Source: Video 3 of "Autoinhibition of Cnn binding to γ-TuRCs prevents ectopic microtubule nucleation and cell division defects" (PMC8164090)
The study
The authors ask how binding between Drosophila Centrosomin (Cnn), a protein that tethers microtubule-nucleating γ-tubulin ring complexes, and those complexes is controlled. They inject mRNA into unfertilized Drosophila eggs to make Cnn carrying phosphomimetic mutations in its PReM domain, which makes it assemble into centrosome-like scaffolds throughout the cytosol. They then compare scaffolds with different N-terminal regions.

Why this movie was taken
It is part of the live imaging of microtubules around scaffolds. The label in the frames says Cnn-T scaffolds, meaning scaffolds with the N-terminal region of the testes-specific isoform. GFP-Cnn scaffolds are green; microtubules, marked by the microtubule-binding protein Jupiter-mCherry, are magenta. Single merged panel, confocal imaging at room temperature. The methods give 1 frame per 30 s for such movies; no clock is printed, and the file repeats frames (about 34 distinct out of 227). Scale bar 5 µm.

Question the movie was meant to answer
How are microtubules arranged around and between the scaffolds, and how do the microtubules and scaffolds behave over time?

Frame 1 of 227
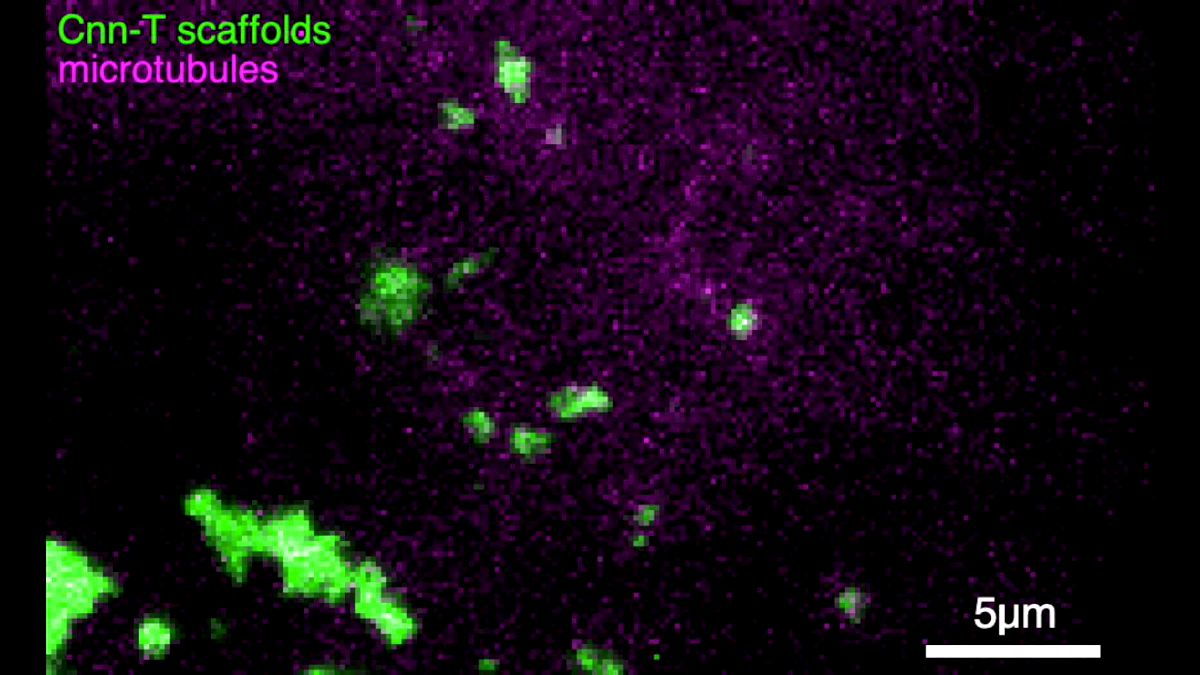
An unfertilized Drosophila egg receives no sperm centrioles, so its cytoplasm has no regular centrosomes and is a good background for testing what Cnn can do alone. At a normal mitotic centrosome, phosphorylation of the PReM domain lets Cnn assemble into a scaffold around the centrioles, and its N-terminal CM1 domain tethers γ-tubulin ring complexes, which template microtubules. Here phosphomimetic PReM mutations bypass the need for that local signal, so scaffolds form throughout the cytosol. The variable is the N-terminal region, taken from the testes-specific isoform. In sperm cells, Cnn-T is known to recruit these complexes to mitochondria, away from centrosomes. If it binds them here, the scaffolds should act as microtubule-organizing centers.

Assembly is already well advanced: GFP-Cnn forms compact bodies about 1 µm across and an irregular, lobed scaffold nearly 8 µm long, which probably grew by smaller ones joining. Microtubules are much less evident. Jupiter is mostly a weak haze between the scaffolds, with a faint streak leading toward one isolated small scaffold and some signal overlapping several others. No clear aster is visible, but a single dim optical section cannot rule out sparse or out-of-plane microtubules, nor say whether any were nucleated at scaffolds or captured by them.

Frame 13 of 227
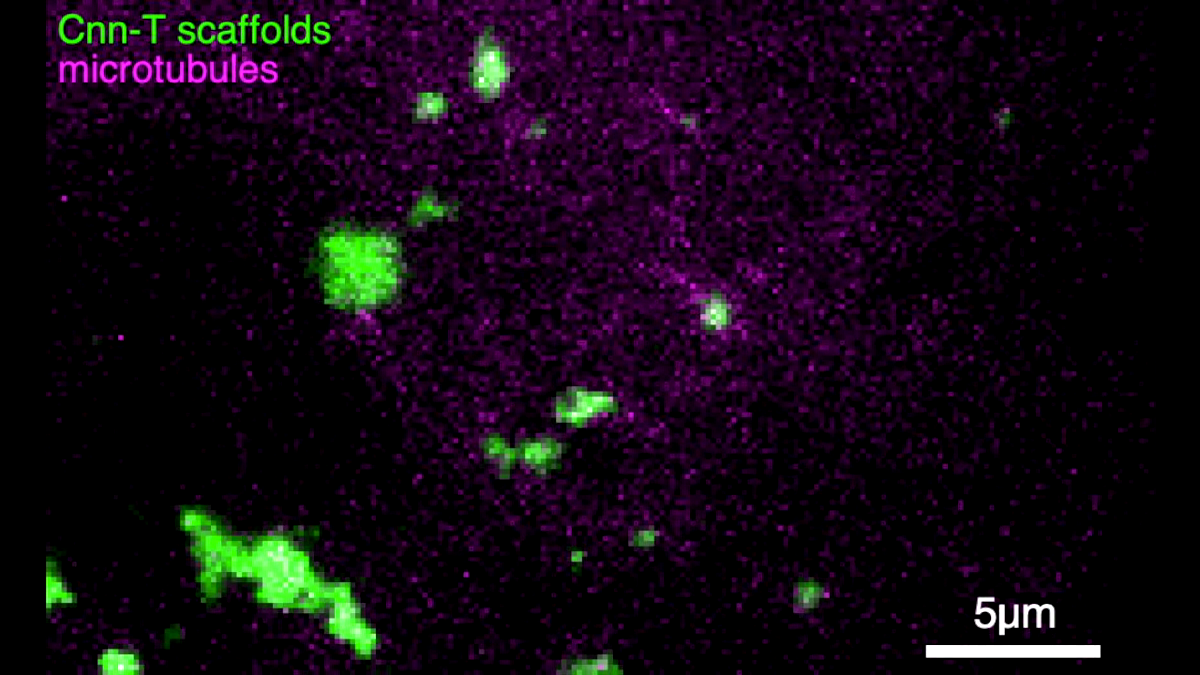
Microtubules now look physically associated with some Cnn-T scaffolds. The isolated small scaffold moves about 0.8 µm, and faint Jupiter streaks still meet it, now from two sides, like a very sparse aster. A small Jupiter tuft also appears against the large round scaffold. Contact that persists as the scaffold moves favours attachment over chance overlap, and fits γ-tubulin ring complexes tethered by Cnn-T, although captured microtubules would look the same. The biggest irregular scaffold shows no obvious microtubules, so size alone does not predict a visible array; the Jupiter haze is also weaker there.

Many scaffolds shift in roughly the same direction, probably carried by cytoplasmic flow. The motion is not uniform, however: the cluster of three barely follows, and two of its small members draw closer until they nearly touch. Pulling along microtubules or uneven flow could each do this. The round scaffold looks larger and brighter, more likely because it moved into focus than because it gained Cnn this quickly.

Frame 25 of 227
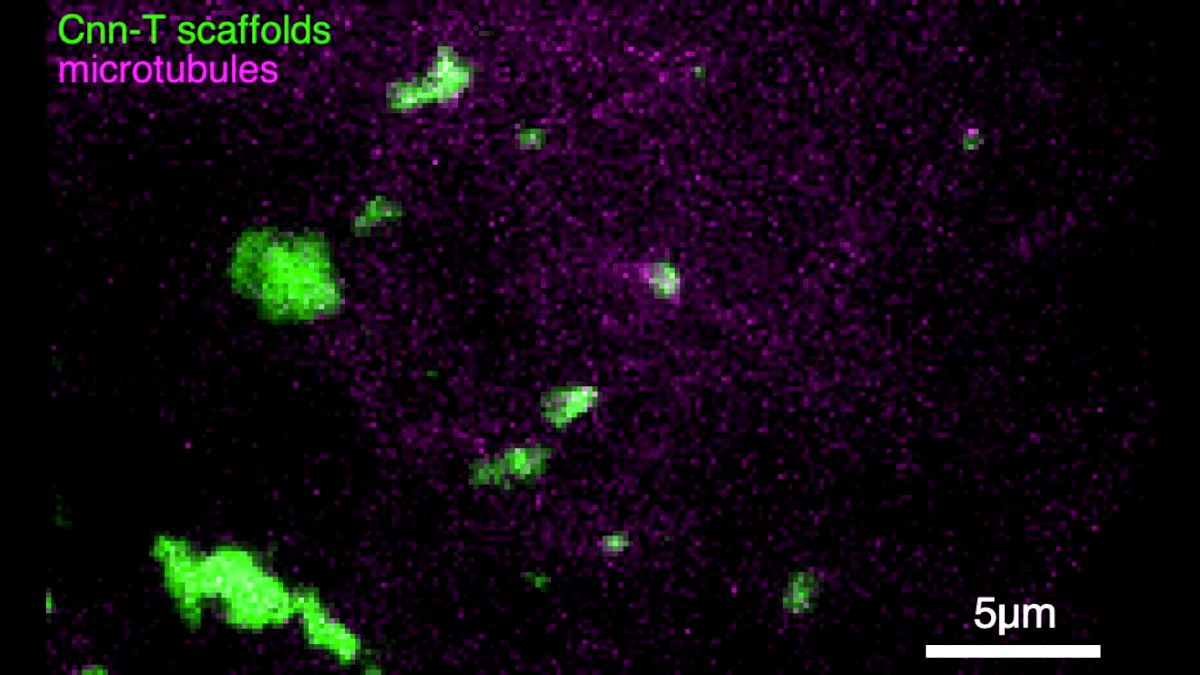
Cnn-T scaffolds are carried into contact with one another. Two neighbours that were separate near the top now touch end to end, or overlap in depth, as one elongated body, after their centres closed from about 2.1 to 1.4 µm. The two small members of the cluster also look almost continuous. Such contacts would be needed for growth by joining, but a single exposure of one optical section cannot tell fusion from a passing touch. Most scaffolds drift the same way, from barely moving to about 2 µm for the large round one, so uneven cytoplasmic flow could bring them together. No microtubule bridge is visible to suggest pulling.

The isolated small scaffold moves about 1.7 µm yet keeps a Jupiter tuft at its surface, now mostly on one side, which strengthens the case for attached microtubules. The round scaffold's tuft is no longer evident, so that contact was brief or left focus. That scaffold now shows a dimmer lobe, probably another part entering the section. The largest scaffold still lacks an obvious array.

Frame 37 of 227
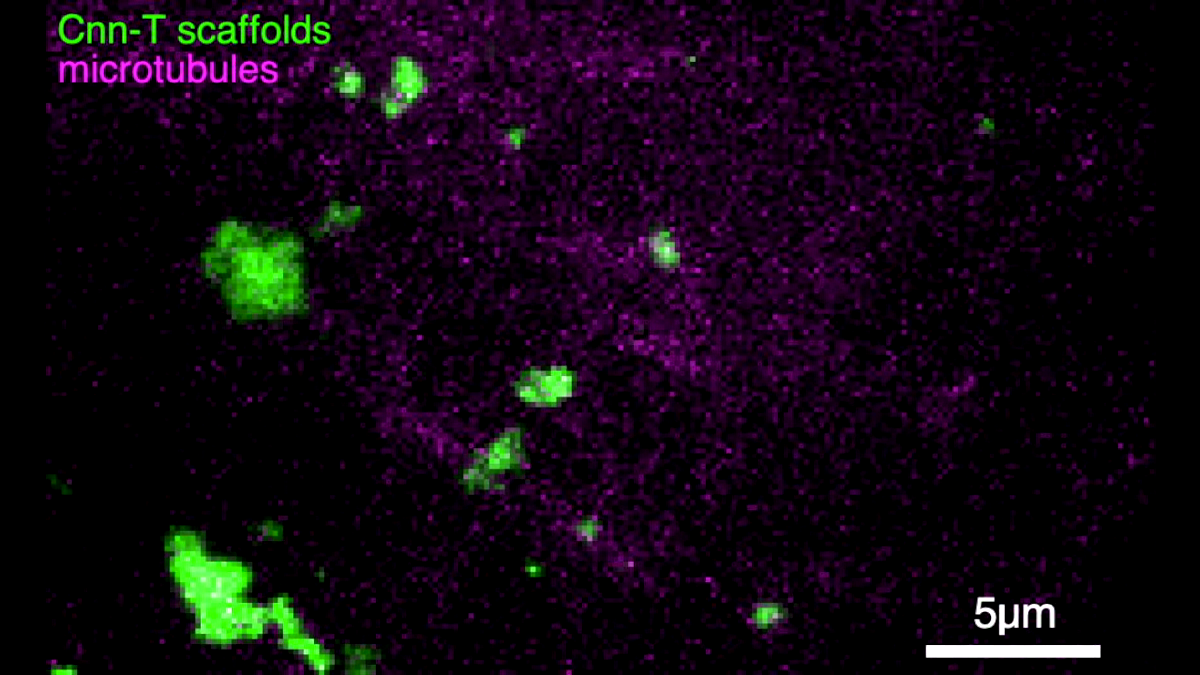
Scaffold contacts differ in strength. The upper pair that had touched has separated, with a clear gap and centres about 1.6 µm apart, so its members had probably only touched or overlapped in depth and do not show growth by joining. The two small cluster members, by contrast, stay continuous while turning together, as expected if they are linked. The largest scaffold changes outline and its narrow arm bends but stays attached, which suggests a cohesive yet deformable Cnn network, although tilting through the section could contribute.

Microtubules now appear at the cluster: a faint Jupiter streak runs up to the rotated pair, and another lies beside the small scaffold beyond it, roughly in line. They may belong to one tract linking scaffolds, but no continuous bridge is visible. The isolated scaffold has lost its dense tuft, leaving only weak streaks nearby, so its array is changeable or left focus. Scaffolds move in diverging directions, favouring uneven flow or local forces over uniform drift.

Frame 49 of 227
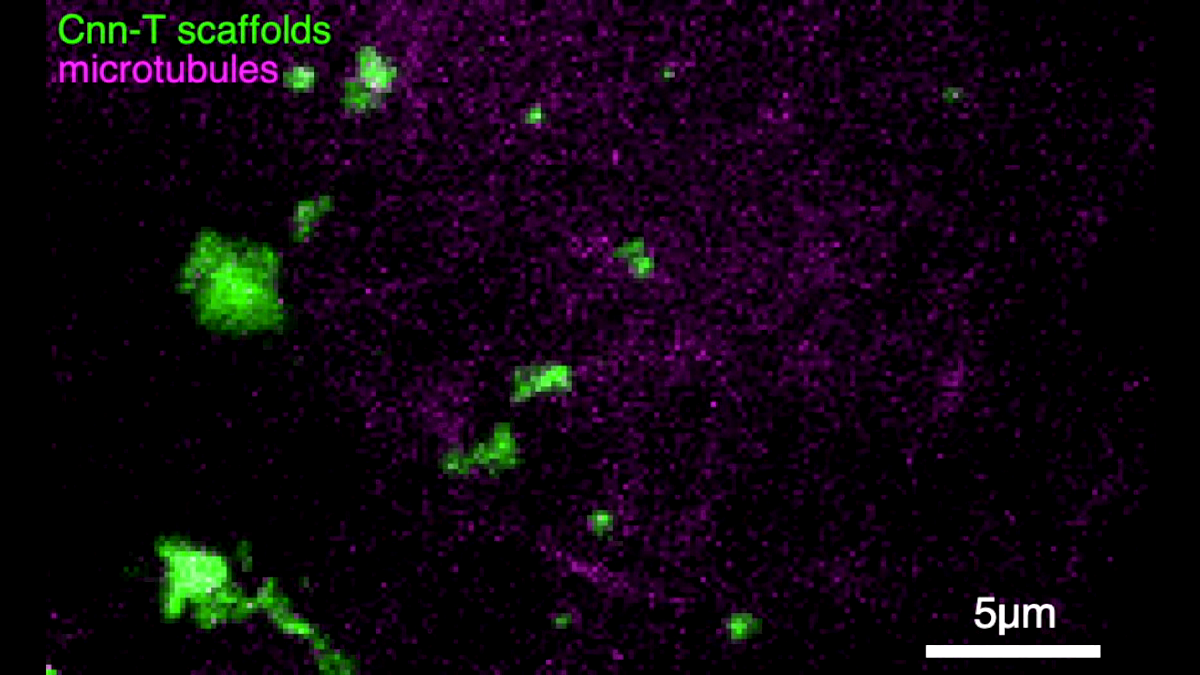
Cnn-T scaffolds are being drawn out yet mostly hold together. The largest keeps a dense body, but its arm now reads as a longer, thinner strand, and the rotated cluster pair becomes two lobes joined by a narrow neck. A linked Cnn network under uneven flow or local pulling would deform this way, though tilting through the section could contribute. The upper pair moves further apart, to about 2 µm, supporting the view that it never fused. Neighbours still move in different directions, and the large round scaffold shifts about 0.8 µm without clearly changing shape.

Microtubules are not firmly tied to every scaffold they pass. The streak near the small scaffold beyond the cluster now lies over 1 µm away, which weakens my suggestion of a tract linking scaffolds. Jupiter signal does persist beside the pair, but as a diffuse patch rather than a streak. No scaffold shows a clear aster, so any nucleation or anchoring by Cnn-T here looks sparse or changeable in this section.

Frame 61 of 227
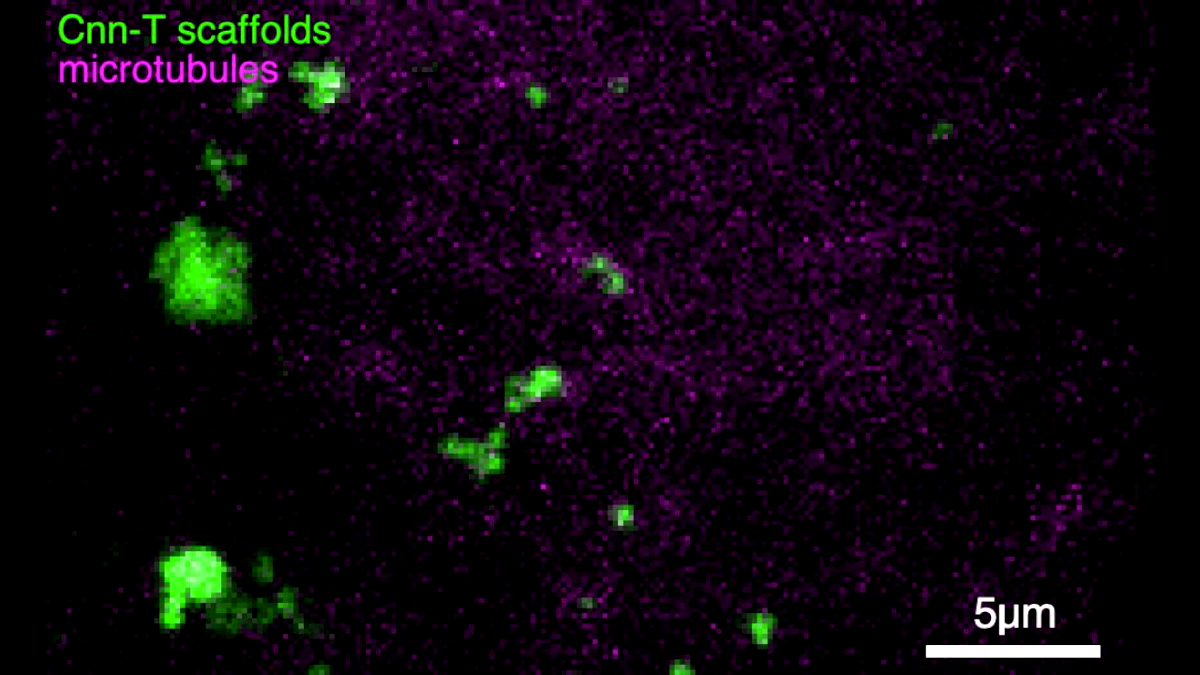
Cnn-T scaffolds are still being carried and sheared by uneven forces in the cytoplasm. The small scaffold beside the large round one moves nearly 3 µm and loosens into dim lobes, while the round one travels about 0.9 µm and keeps its shape. The upper pair moves together, holding its spacing near 2 µm, and small scaffolds below the cluster move the opposite way. Nearby scaffolds with such different paths fit swirling flow. The largest scaffold's dense body hardly moves, but its strand now appears as faint pieces. It may have broken or tilted out of the section. The necked pair refolds, and one lobe nearly meets its neighbour.

Microtubule contacts differ too. Jupiter haze still flanks the isolated scaffold after it moves about 0.9 µm, which favours attachment there. The diffuse patch near the necked pair is no longer beside it, and the streak below the cluster is gone, so those were probably passing, short-lived or out-of-focus microtubules. No aster is visible.

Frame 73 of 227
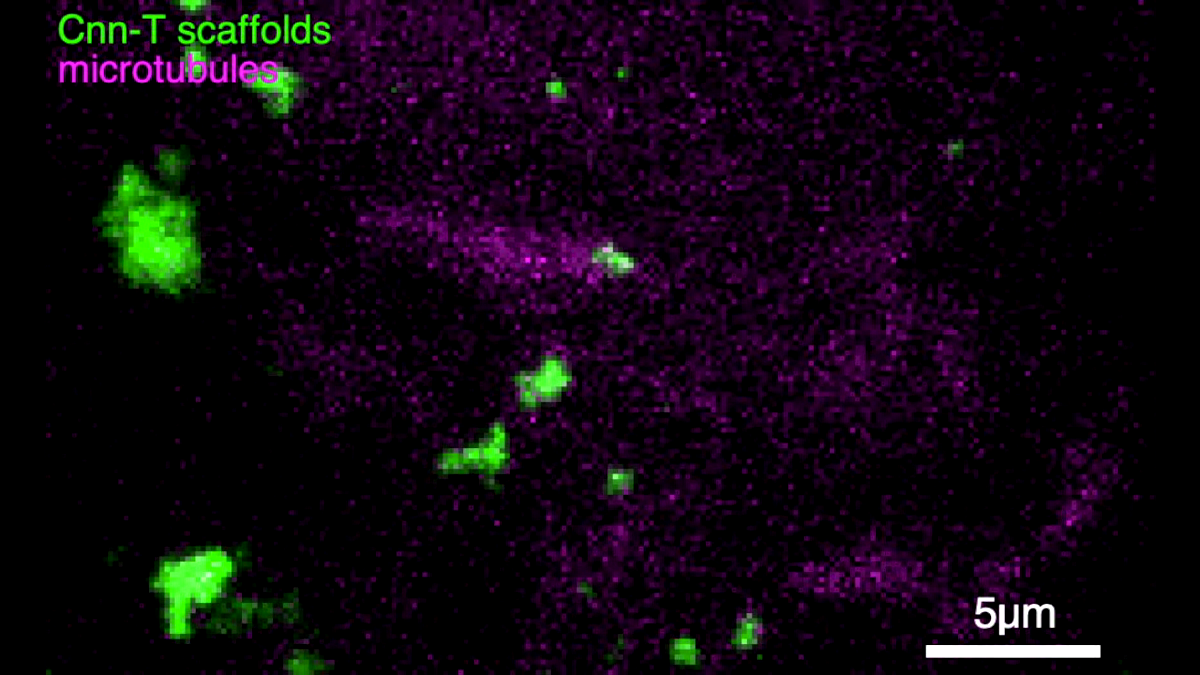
Microtubules now form an extended array at a Cnn-T scaffold. From the isolated small scaffold, Jupiter signal stretches to one side for about 7 µm and thins at its far end, probably a bundle. Its end meets the scaffold where haze lay before, and the scaffold itself moves only about 0.5 µm. This strengthens the case for attachment and fits γ-tubulin ring complexes tethered by Cnn-T. In Drosophila oocyte spindles plus ends grow at about 0.18 µm/s (PMC4154291), or 5 to 6 µm in the 30 s between exposures. Outgrowth from the scaffold alone would therefore need to be fast, and overlapping microtubules or a bundle tilting into the section could help to make this length. The signal is strongest partway along and one-sided, so capture remains possible.

A second tract, nearly 4 µm long, appears with no scaffold against it in this section, so its microtubules may have arisen independently or from a scaffold out of focus.

The large round scaffold moves nearly 2 µm and becomes lobed without an evident array. The necked pair stretches but holds together, while its neighbour separates, so their near contact did not lead to joining.

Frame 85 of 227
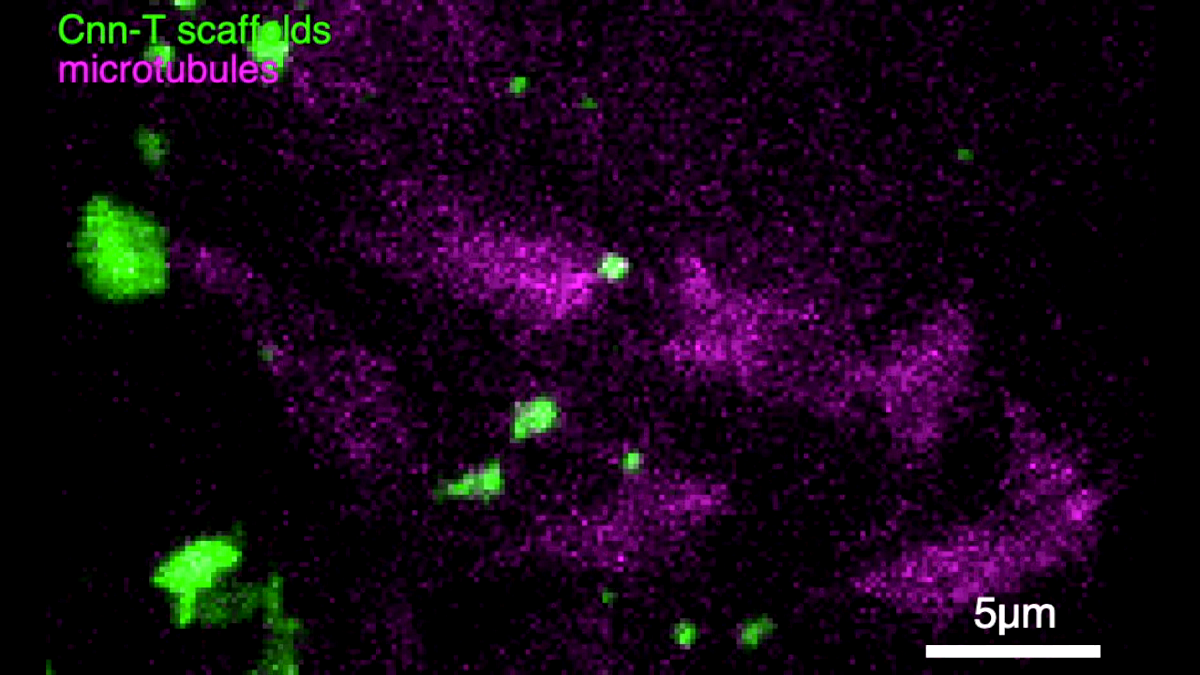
Microtubules accumulate across much of the cytoplasm within one 30 s interval, well beyond the scaffold contacts seen before. Jupiter haze gives way to broad, brighter tracts with darker gaps between them, and mean Jupiter signal outside the scaffolds rises by about 80%, suggesting widespread polymerization or bundling. Bundles entering focus could contribute, but scaffolds show no matching general brightening.

The isolated scaffold moves only about 0.2 µm while its array widens and becomes strongest beside it. That strengthens the case for attachment and fits nucleation by γ-tubulin ring complexes tethered by Cnn-T, though capture remains possible. A second tract lies beyond its opposite side, across a gap. The large round scaffold becomes more compact and now meets a Jupiter streak running toward a tiny scaffold and a diffuse patch beyond it.

Several dense tracts have no scaffold against them, so scaffolds in this section do not explain all the microtubules. The largest scaffold still lacks an array, although dim strands reappear beside it, making tilt or refocusing more likely than breakage earlier.

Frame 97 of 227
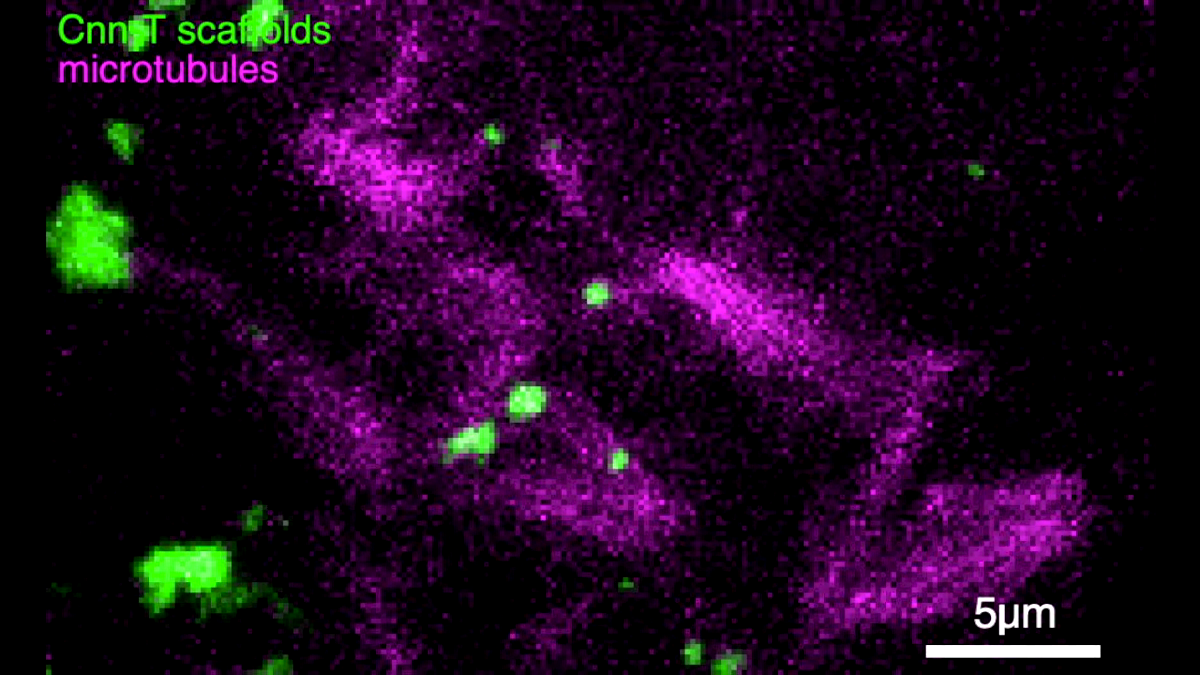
Microtubules keep gathering into denser, more parallel bundles while their contacts with Cnn-T scaffolds rearrange within 30 s. The isolated scaffold moves roughly 0.9 µm and loses the dense array at its flank. A brighter, straighter tract now lies on its opposite side, joined to it by only faint Jupiter signal. That weakens my case for a stable array nucleated there: bundles may have been captured, released or carried past, although focus change could also contribute.

The large round scaffold moves about 1 µm and still meets the Jupiter streak running past the tiny scaffold to the patch beyond. The contact persists, but the streak is faint and a bundle merely lying beside the scaffold would look the same. Microtubules also now reach the cluster from above and extend toward the small scaffold beyond it, so some tracts span neighbouring scaffolds. The necked pair shortens and comes closer to its neighbour, perhaps through pulling or flow.

The most clearly parallel bundles still have no visible scaffold at them, and the largest scaffold still lacks an array, so scaffold position alone does not explain microtubule organization in this section.

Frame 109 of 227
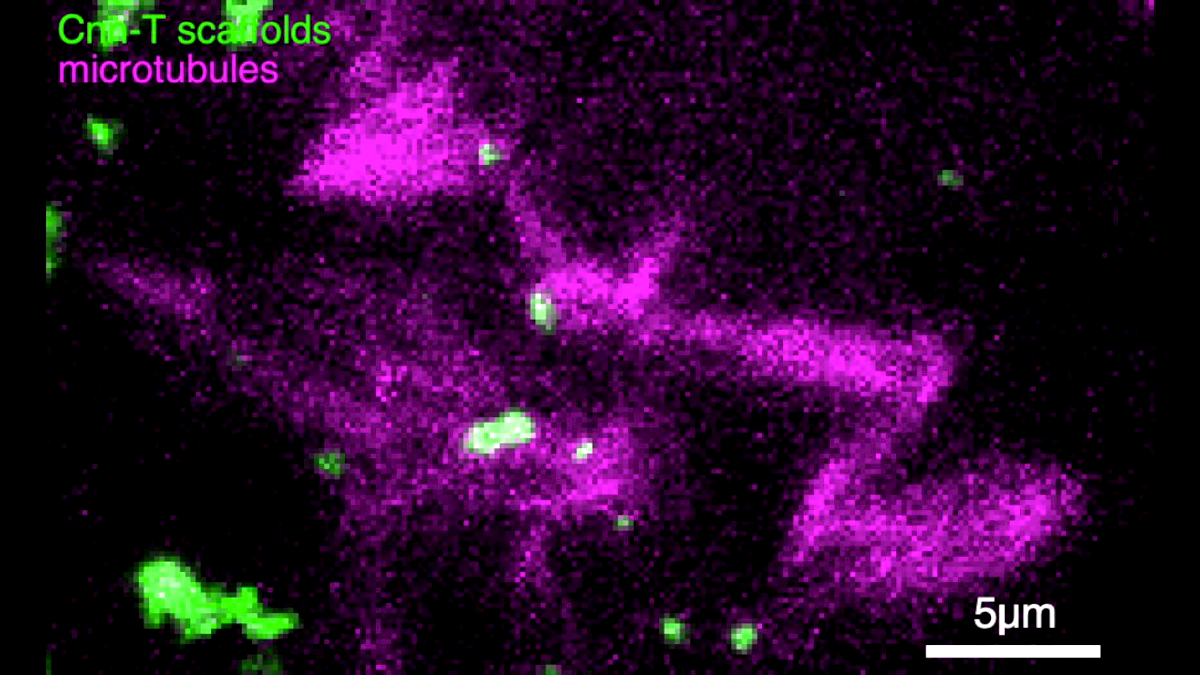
Microtubules continue to thicken into dense tracts, and small Cnn-T scaffolds now sit at their ends and junctions. The isolated scaffold moves about 1.6 µm yet has a strong Jupiter tract right against it. One branch runs toward a scaffold at the corner of a dense, fan-like array, so microtubules now nearly span the two. Jupiter signal also overlaps the small scaffolds more, which fits tethered γ-tubulin ring complexes, though capture and bundling would look similar. Bundles meet at sharp angles elsewhere with no visible scaffold, so scaffolds do not mark every junction.

The necked pair and its neighbour close from about 2 to 0.9 µm and now look continuous. Microtubule pulling or flow could have done this, and earlier contacts came apart, so fusion is unproven. The large round scaffold moves mostly out of view, leaving its streak over 1 µm behind, so that contact was not a firm attachment. The largest scaffold's arm reappears as a thick, connected piece, supporting tilt over breakage, and still carries no array.

